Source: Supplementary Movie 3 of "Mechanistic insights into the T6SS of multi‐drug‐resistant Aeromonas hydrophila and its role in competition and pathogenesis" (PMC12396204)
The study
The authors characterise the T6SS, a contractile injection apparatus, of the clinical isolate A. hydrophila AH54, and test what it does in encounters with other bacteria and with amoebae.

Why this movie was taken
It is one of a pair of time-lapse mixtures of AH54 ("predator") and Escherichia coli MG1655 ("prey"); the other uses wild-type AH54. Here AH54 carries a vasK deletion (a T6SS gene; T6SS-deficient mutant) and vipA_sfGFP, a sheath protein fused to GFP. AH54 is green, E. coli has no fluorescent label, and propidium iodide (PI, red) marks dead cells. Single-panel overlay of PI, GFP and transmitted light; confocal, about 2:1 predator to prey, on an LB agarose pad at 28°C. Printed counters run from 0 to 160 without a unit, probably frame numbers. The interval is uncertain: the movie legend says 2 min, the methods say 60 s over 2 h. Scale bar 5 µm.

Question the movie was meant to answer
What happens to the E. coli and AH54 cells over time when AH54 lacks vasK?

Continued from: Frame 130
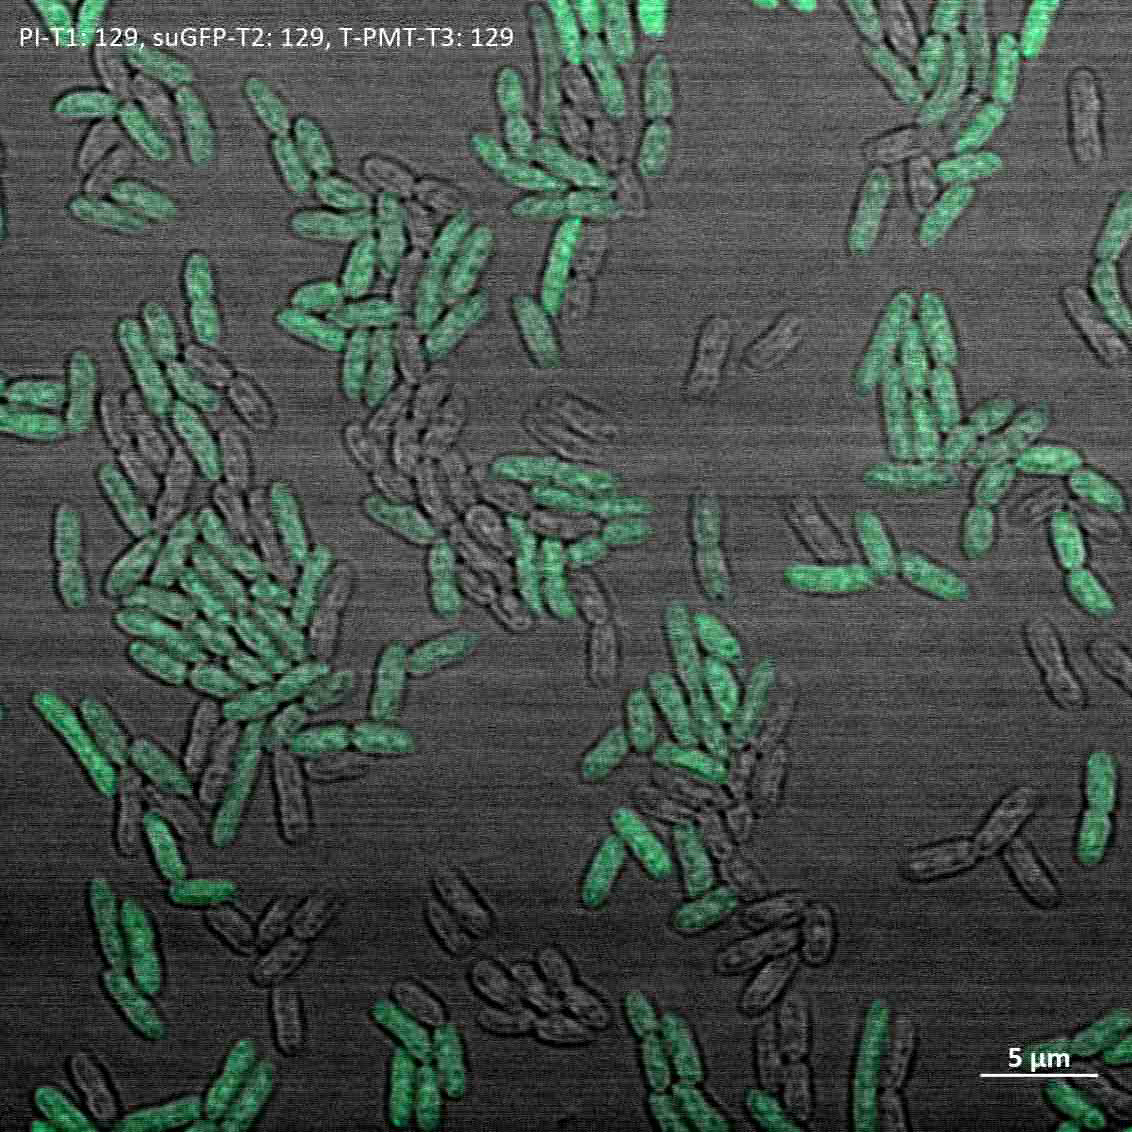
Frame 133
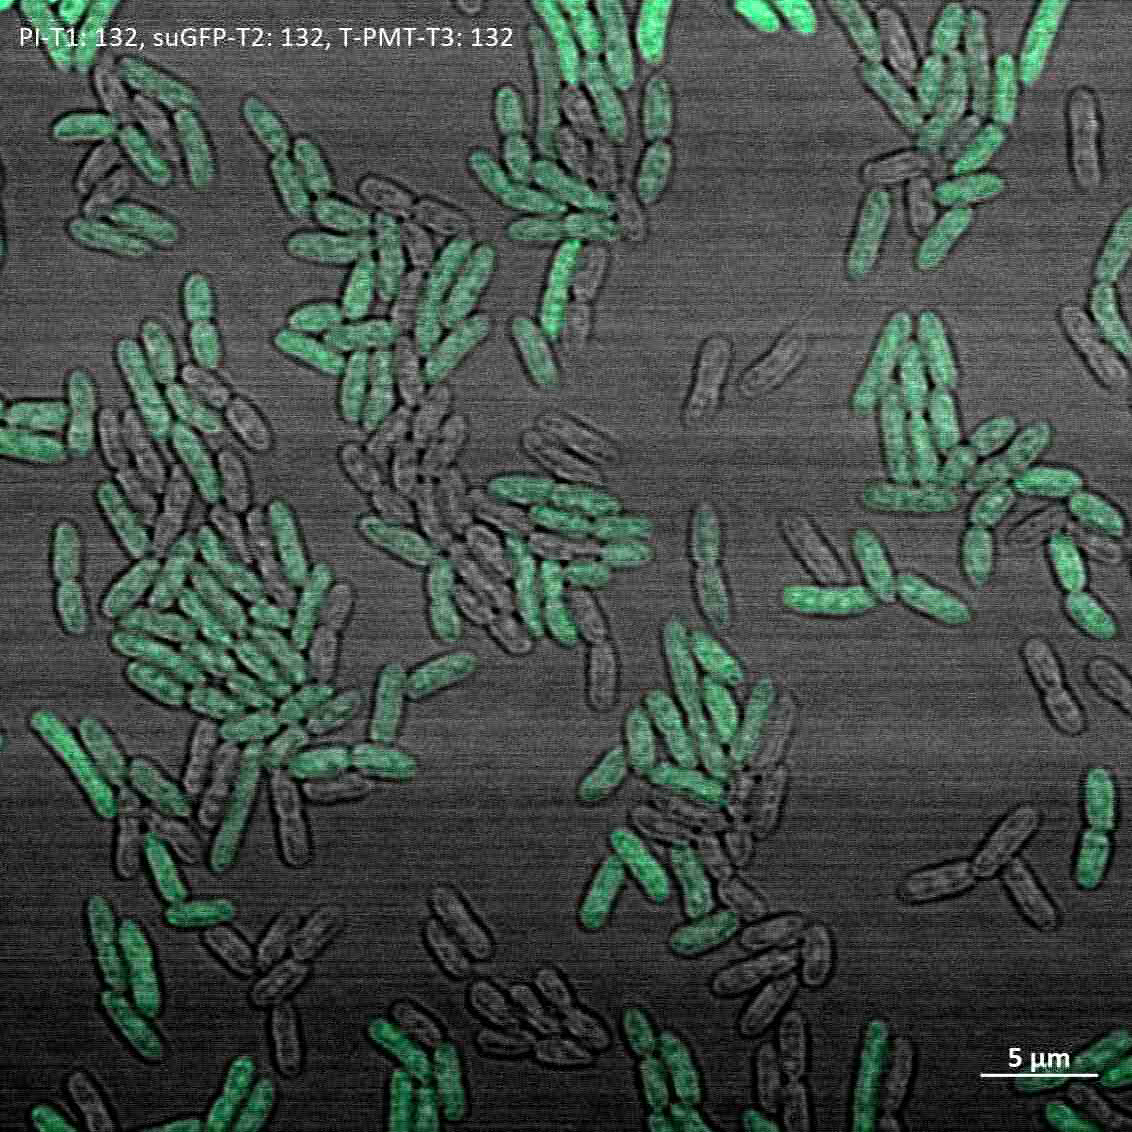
Both species stay intact and keep constricting over these three counts (3 to 6 minutes), with no sign that the vasK mutant harms its prey. An isolated E. coli rod near the right-hand edge shows a distinct mid-cell waist where it had only a shallow one, and the dim AH54 rod between the central and right-hand clusters now reads as two lobes. Both probably reflect continuing septal ingrowth, but sharper focus exaggerates the step, and neither pair separates. Such a small advance is expected if constriction takes many minutes.

Prey packed among AH54 in the central and lower clusters regain complete outlines along with isolated prey, and no cell fills with PI, so crowded contact still produces no detectable envelope damage.

VipA-sfGFP remains diffuse and granular, including in AH54 cells pressed against E. coli, with no clear extended sheath or persistent bright focus.

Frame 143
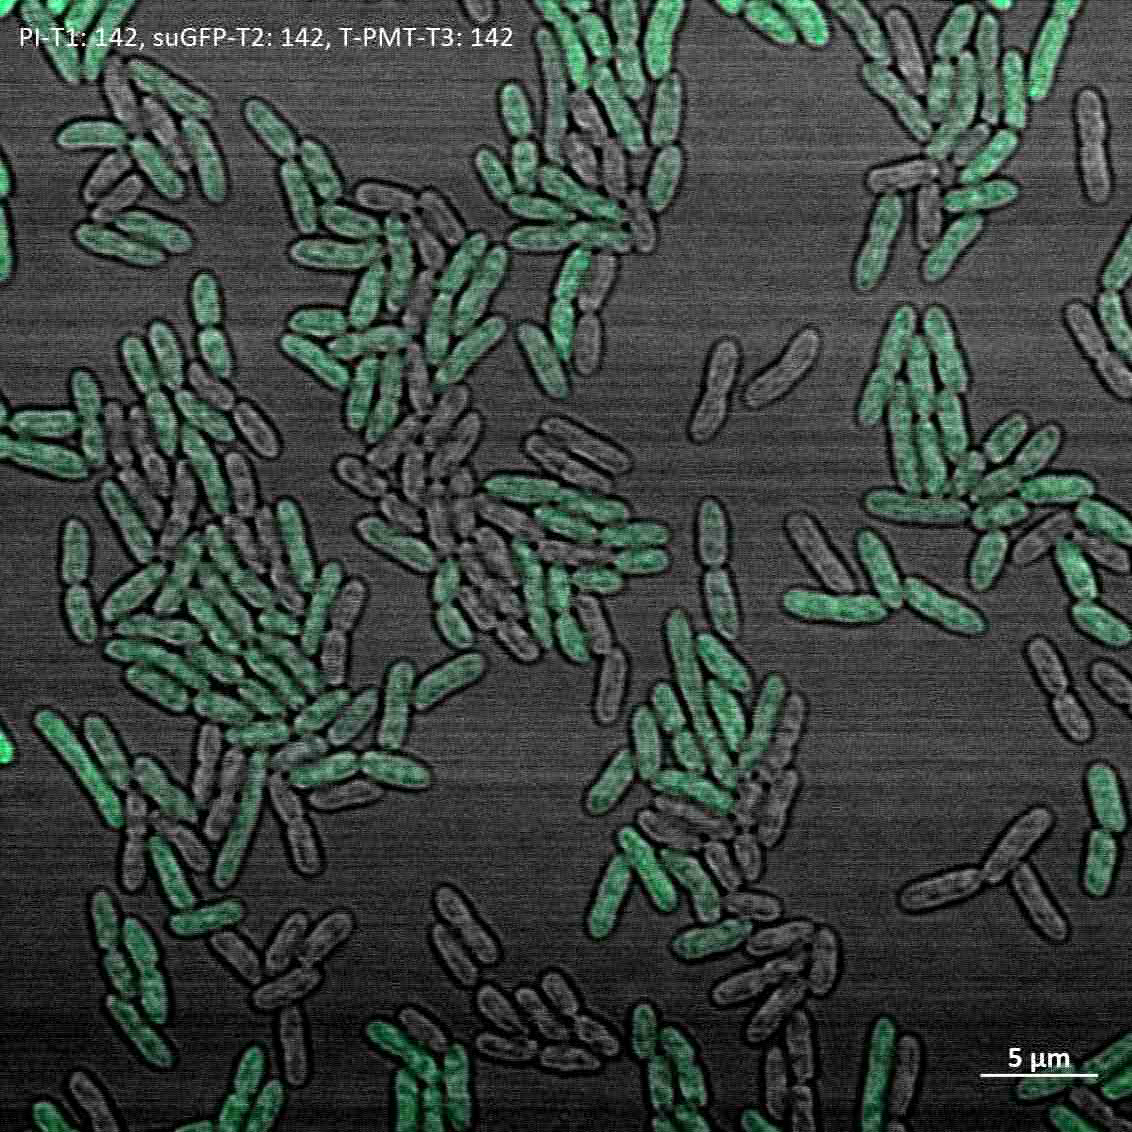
Both species bring several divisions close to completion over these 10 counts (10 to 20 minutes). The bright AH54 rod near the right-hand edge has gone from two joined lobes to offset daughters that hinge apart, and the dim AH54 rod between the central and right-hand clusters narrows to a fine junction. The bright AH54 cell flanking prey below the upper cluster also develops a distinct waist. Septal wall is probably being built and split together, with continued elongation helping to push the halves apart.

E. coli keeps pace: the waisted prey rod near the right-hand edge narrows to a thin, bent junction, and two other isolated prey deepen their waists, although sharper focus adds to the effect. Prey packed against AH54 keep complete outlines, and no cell fills with PI, so even late in the assay the vasK mutant shows no detectable killing.

VipA-sfGFP stays diffuse and granular in constricting AH54 cells, with no clear extended sheath.

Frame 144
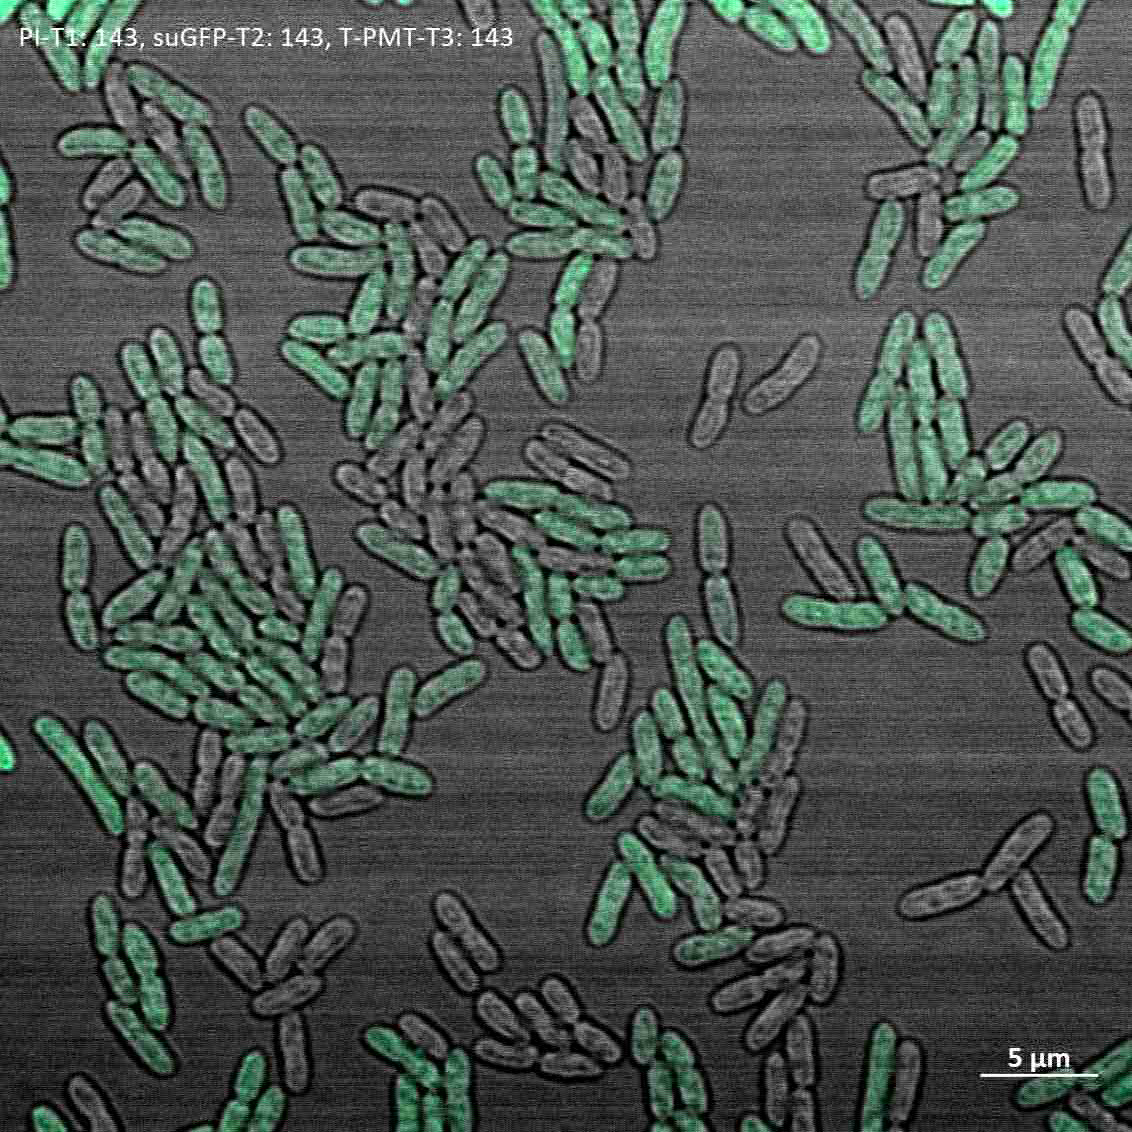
Neither species visibly changed over this single count (1 to 2 minutes), and the whole field simply shifted slightly. The late-stage pairs hold their state: the dim AH54 pair between the central and right-hand clusters and the bent E. coli pair near the right-hand edge keep the same fine junctions, and neither separates. Final splitting of the septal wall therefore takes longer than one count in these cells, consistent with the slow constriction seen so far.

E. coli lying against AH54, including the rod whose pole abuts the AH54 trio below the right-hand cluster, keeps a complete outline, and no cell fills with PI. Bodies look paler in both species and in isolated prey alike, so this is a focus or illumination change and not loss of cell contents.

VipA-sfGFP remains diffuse and granular, with no clear extended sheath, so contact still gives no sign of sheath assembly without VasK.

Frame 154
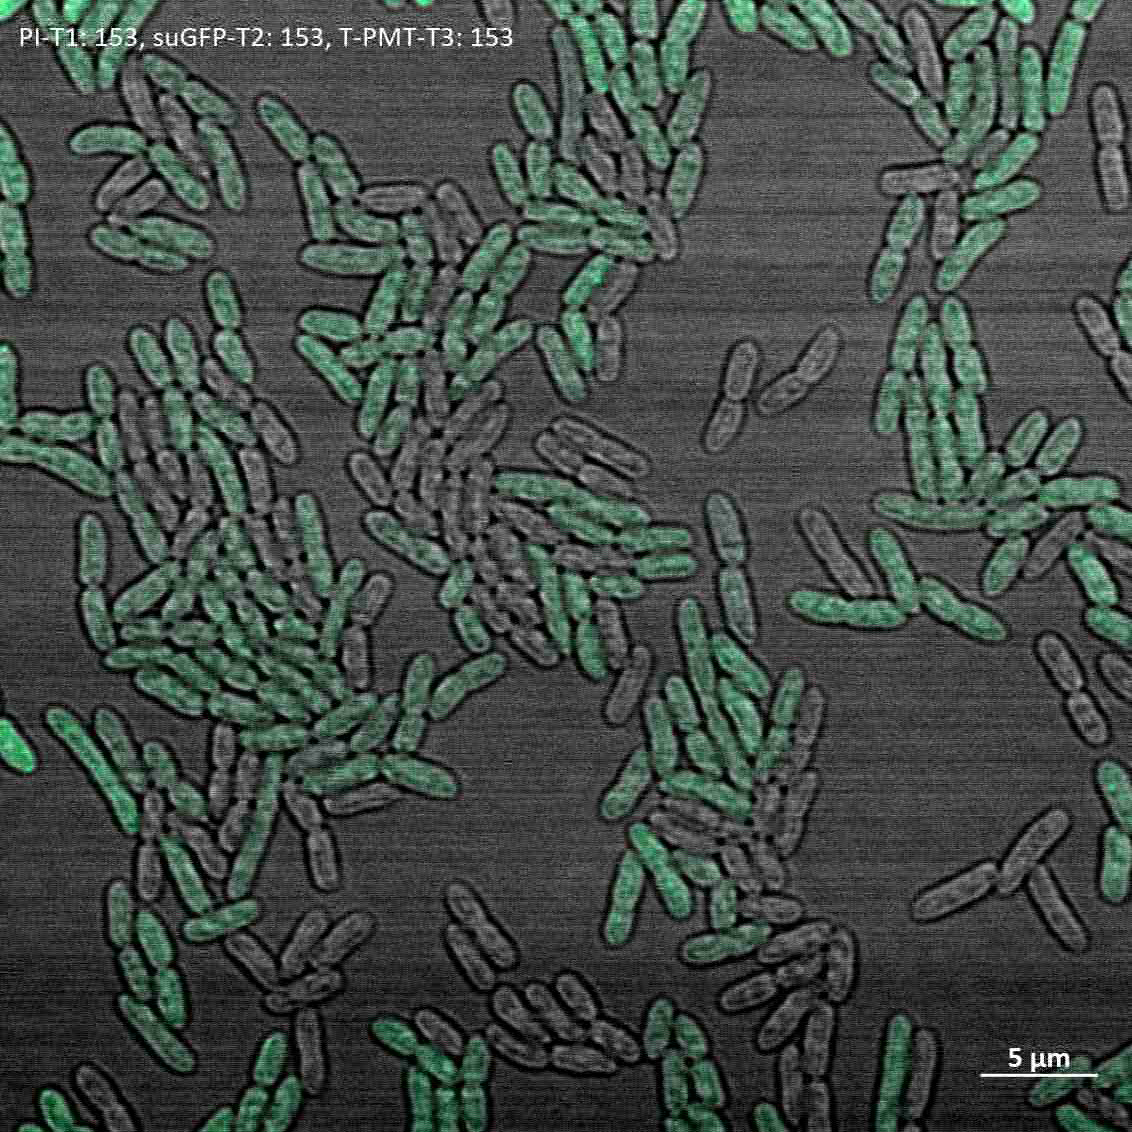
E. coli and the vasK mutant both carry further constrictions forward over these 10 counts (10 to 20 minutes). The isolated prey rod that had only a shallow waist now has two distinct lobes, and its neighbour narrows to a fine junction. The prey hanging below the large left-hand cluster, against AH54, also deepens its constriction, so division advances similarly with and without contact. Among AH54, the upright rod at that cluster's lower edge and one hanging below the upper-right cluster each become clearly two-lobed. The bent E. coli pair near the right-hand edge still holds its narrow junction, so final wall splitting remains slow.

Prey fade midway, isolated or touching AH54, then regain complete outlines together; this is defocus, and no cell fills with PI.

VipA-sfGFP stays diffuse and granular. A few pinpoint foci appear in upper-cluster AH54 cells, perhaps small aggregates newly in focus, but no extended sheath forms.

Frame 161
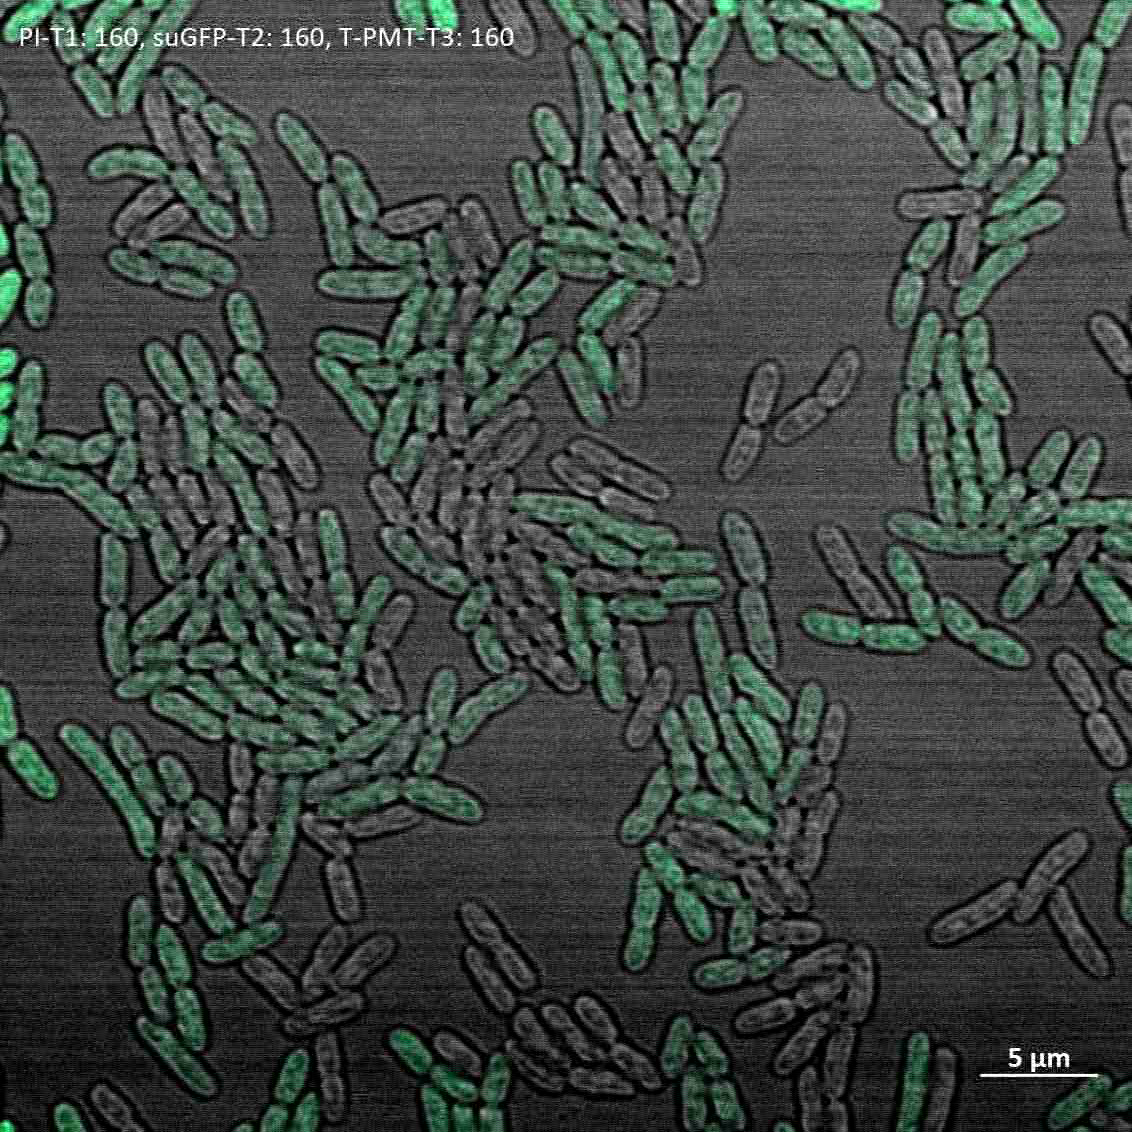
By the last count, both species are still dividing, and E. coli does so while touching the vasK mutant. Over these seven counts (7 to 14 minutes), the prey rod whose pole abuts the AH54 trio below the right-hand cluster pinches from a nearly straight cylinder into two lobes. The waisted prey below the large left-hand cluster hinges at its junction, as late-stage daughters do when they push apart. Isolated E. coli pairs remain joined. AH54 cells in the trio deepen their waists into distinct lobes, and a horizontal AH54 rod at the left edge of the large left-hand cluster also pinches in two. Prey pale and recover together with focus, and none fills with PI.

VipA-sfGFP stays mostly diffuse, without clear extended sheaths. The bright AH54 cells drifting in at the left edge are filled throughout, which shows how unevenly the reporter is expressed.

This fits VasK being needed for productive sheath assembly and killing. In V. cholerae, deleting the same gene abolishes contractile sheaths and E. coli killing (PMC7545191). No PI-positive cell appears here, although the paired wild-type movie shows that PI marks dead cells under matching conditions; continued prey division is the stronger evidence of survival.

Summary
This contact assay mixes A. hydrophila AH54 lacking VasK, an inner-membrane T6SS component, with E. coli. Without VasK, VipA-sfGFP subunits probably lack a functional platform for building a sheath that can fire. The reporter stayed largely diffuse from count 0 to 160 (about 2.7 or 5.3 hours, depending on the interval), with occasional foci and no clear cell-spanning sheath.

Both species began as short cells and barely grew before count 27, consistent with lag; AH54 area rose only about 12%. A few cells were then constricting; AH54 division was widespread by 47, and its area reached about 2.6 times the start by 132. Prey groups, including prey-only ones, also gained rods, but more slowly: prey that could be followed singly, touching AH54 or not, made at most one division by 160. The long isolated E. coli rod had become two angled daughters by 109, still touching. By 160, prey were tightly packed among AH54, yet kept complete outlines. Repeated fading affected touching and isolated cells together, so it was defocus. No cell filled with PI; rare pinpoints lasted one frame and some lay on empty agar.

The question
When AH54 lacks VasK, E. coli survives prolonged contact, lengthens and multiplies, and AH54 multiplies too. The movie answers this descriptive question clearly: compare frames 0, 27, 111, 132 and 160, particularly the prey packed among AH54 below the upper-left clusters and in the central cluster. Frame 118 shows that apparently fragmented prey were intact, and between 153 and 160 a prey rod touching AH54 pinches in two.

The paired wild-type movie helps with why. There, AH54 carries at least five times more VipA-sfGFP foci and bars per AH54 area, and several unlabelled cells wedged among AH54 become PI-positive, so staining and sheath detection both work. The match is imperfect: that field starts denser and with dead cells already present, some PI-positive cells carry VipA-sfGFP foci and so are AH54, and many prey survive. Loss of sheath assembly and of E. coli killing agrees with V. cholerae lacking the same gene (PMC7545191, PMC3166118). Complementation would still be needed for firm attribution. Sparse sampling could miss brief sheaths, and mild growth inhibition was not tested against prey grown alone.

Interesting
1. An isolated AH54 cell left of the right-hand cluster is slightly brighter in VipA-sfGFP than the average cell at 0, but falls below average by about 54, to roughly two thirds of it by 118, and its daughters are very faint by 160. Reduced synthesis plus dilution could explain this. The whole field also fades after about 110, as the wild-type movie does later on, so bleaching or focus adds to the final loss but not to the earlier difference. The dimming is fairly certain, the cause is not. Lineage tracking with a constitutive second fluorophore would separate them.

2. A few AH54 rods become long without a clear waist while neighbours divide; one below the large left-hand cluster grows from about 2.5 to 6 µm. This could reflect variable division timing or delayed septation. I am fairly sure of the elongation, since the late frames are sharp, but not of the cause. FtsZ and membrane labels in tracked cells, with and without vasK and the sfGFP fusion, would test it.

3. A polar focus appears in the same AH54 lineage from 0 to about 105, stays at one outer pole through division, and drops out briefly, for example at 6 to 10 and 53 to 54, when the cells look dark and sharp. Aggregated VipA inherited by one daughter is the likeliest reading, since polar foci in V. cholerae membrane-complex mutants are read that way (PMC7545191), but a stalled assembly is possible. Second-scale z-stacks, FRAP and co-labelled baseplate or ClpV could distinguish them.

